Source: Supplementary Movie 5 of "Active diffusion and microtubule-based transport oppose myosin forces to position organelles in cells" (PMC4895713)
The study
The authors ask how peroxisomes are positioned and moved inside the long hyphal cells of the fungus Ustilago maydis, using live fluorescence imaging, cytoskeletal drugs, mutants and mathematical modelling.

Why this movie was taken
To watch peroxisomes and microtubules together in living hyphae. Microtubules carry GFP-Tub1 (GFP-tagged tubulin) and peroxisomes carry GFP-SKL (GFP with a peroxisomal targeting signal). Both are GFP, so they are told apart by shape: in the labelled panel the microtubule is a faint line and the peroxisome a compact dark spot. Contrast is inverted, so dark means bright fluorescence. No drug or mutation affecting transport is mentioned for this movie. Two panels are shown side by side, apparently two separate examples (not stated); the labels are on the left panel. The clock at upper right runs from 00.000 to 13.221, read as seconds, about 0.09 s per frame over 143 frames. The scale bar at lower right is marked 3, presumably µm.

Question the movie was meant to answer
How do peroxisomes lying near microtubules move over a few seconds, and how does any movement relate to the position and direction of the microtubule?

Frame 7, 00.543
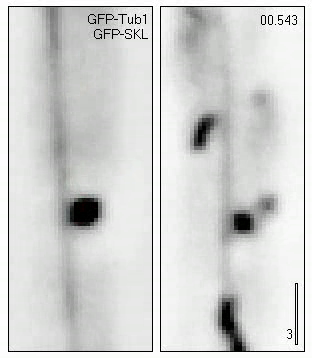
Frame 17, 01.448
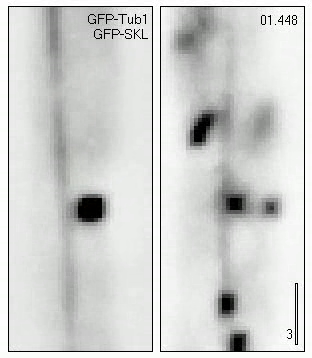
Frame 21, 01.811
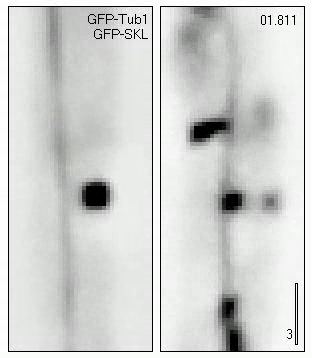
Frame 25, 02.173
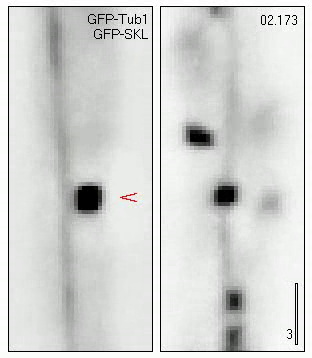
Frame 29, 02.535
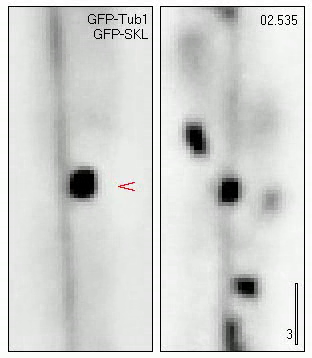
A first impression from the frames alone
One peroxisome climbs a one-way staircase instead of making reversible bouts. Seen: after its first backward slip this peroxisome advances by roughly 2 µm (bar taken as 1 µm). It moves in steps separated by parked periods (about 2.5-3.6 s, 4.0-5.1 s, most of 5.5-11.5 s) and gives back little after each step; the largest slip, about 0.2 µm near 12.4 s, is soon recovered. The notes treated each burst separately and concluded that movement is reversible. Over the whole movie this organelle is the exception: its neighbours oscillate about a place or end close to where they began. Inference: repeated short pulls in one direction with re-anchoring between them, a ratchet, could move a peroxisome several times its own size without a towed run. Random agitation can also give one such track among a few organelles.

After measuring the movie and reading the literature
One peroxisome's one-way steps: real, no ratchet
One peroxisome of five in this movie really does advance about 1.8 micrometres in same-direction bursts with almost no backsliding, but 188 track segments from a second movie of the same fungus show no tendency to keep direction from burst to burst, so a ratchet is not supported.

The test the ratchet needs came out against it. If peroxisomes kept direction between pulls, successive bursts should agree. In 188 non-overlapping segments of Movie 1 they agreed in 44 of 108 pairs, and no more segments than chance were directional; injected staircases were detected in 30-68% of segments. This rules out a common ratchet in that movie, not a rare one, nor one limited to microtubule-touching peroxisomes.

The observation itself is real, in 1 of 5 organelles tracked here. The peroxisome slips 0.13 um, then reaches a net 1.80 um in 13.2 s (bar taken as 1 um although labelled 3). It shows a slow climb of 0.44 um, a fast step of 0.53 um, a one-second park, a second fast step of 0.35 um, six seconds near rest, and a late creep with one recovered 0.17 um slip. That is two clear steps with slower climbs. All four bursts found by a fixed detector go up, against 3 of 11 agreeing pairs in three neighbours.

It is not an artefact. No frames repeat; about four are missing before the first step, but both steps are fully sampled. Neighbours do not share the motion. Most distance was gained before its long contact with the pair.

The track is unusual, which counts against calling it ordinary. No Movie 1 segment reached 1.8 um, and only 3 of 188 reached 1 um. Its mean-square-displacement exponent is 1.5 against 0.8-1.1 for neighbours; sign-flip p is 0.006-0.06, or 0.03-0.27 after picking the best of five. Simulated diffusion at the paper's rate reaches 1.8 um in 0.5% of segments. Coincidence, perhaps with a brief interrupted ride, remains the best reading.

What pulls is untested. The second step accompanies a sideways microtubule sweep toward the peroxisome; during the first the microtubule is almost still and the peroxisome leaves it. Endosomes fit the paper's mutants but are unlabelled here. Movie 4 decides nothing, since its untreated panel also lacks the behaviour.

The paper already reports occasional directed displacements under 2 um and cites this movie for short axial accelerations, shows reversing examples in Supplementary Fig. 1d and one-sided tracks in Fig. 4h; Fig. 5b shows only microtubule bending. It does not test persistence between bursts. Verdict: observation confirmed; ratchet not supported; an extreme example of a known behaviour.

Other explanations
1. Ratchet with re-anchoring, about 4%. For: 4 of 4 bursts upward in this organelle, little backsliding, long parking. Against: no persistence in the population test (44 of 108); no anchor visible; one organelle. Not run: 30-60 s tracks beside labelled microtubules, kinesin-3 or dynein mutants (no such movies).

2. Microtubule bending carries it, about 10% as sole cause. For: in frames 53-57 the microtubule segment above it moved 0.24 um sideways while it rose 0.35 um and the gap closed from 0.41 to 0.07 um; lateral speed vs advance r = 0.43, circular-shift p = 0.04. Against: in frames 38-42 the microtubule moved -0.03 um while the target rose 0.53 um and moved away (gap 0.22 to 0.52 um); shifted controls reach r = 0.59; the paper scores such co-motility at 1.71%.

3. Interrupted directed run (a short hitchhiking ride on an endosome), about 9%. For: first step near the 1.9 um/s run speed and MSD exponent 1.5, close to the paper's 1.6 cut-off for directed motion. Against: long parking, steps of 0.35-0.53 um against a 6.5 um run length. Not separable from the best explanation without labelled endosomes.

4. Artefact, about 2%: see checks.

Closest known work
PMC4895713 (source, opened) is nearest: the same movie; reports short directed displacements under 2 um and near-linear MSD. Left as new: only the description of one organelle whose successive bursts agreed, and the count showing that bursts in Movie 1 do not keep direction.

PMC5176036 (opened, passages): peroxisomes bind endosomes transiently and fall off; endosome traffic also stirs the cytoplasm. Differs: no serial same-direction bursts in the passages read.

PMC5476193 (opened, passages): review of the drift, diffusion and transient-binding model; no burst persistence in the passages read.

PMC4882512, PMC12937800 (openings in search results only, not opened): saltatory peroxisome motion and pause-and-run transport in other systems.

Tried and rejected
Ratchet as a general behaviour: 44 of 108 consecutive bursts same direction. Drift, repeated frames, exposure change. Identity swap as source of the main gain. Microtubule bending as common cause of both steps. Movie 4 as drug control: untreated panel lacks the behaviour too. Bar as 3 um: about 4.4 um/s steps and implausible pixel size. My earlier Movie 1 figures (5-9% of tracks with at least 1 um, 5 of 145 at least 1.5 um) used the best or overlapping windows per track and overstated how common such shifts are; the unselected count is 3 of 188. Limits of that test: Movie 1's clock is irregular, coarse tracking may break or merge tracks, and its run filter removed no segment.

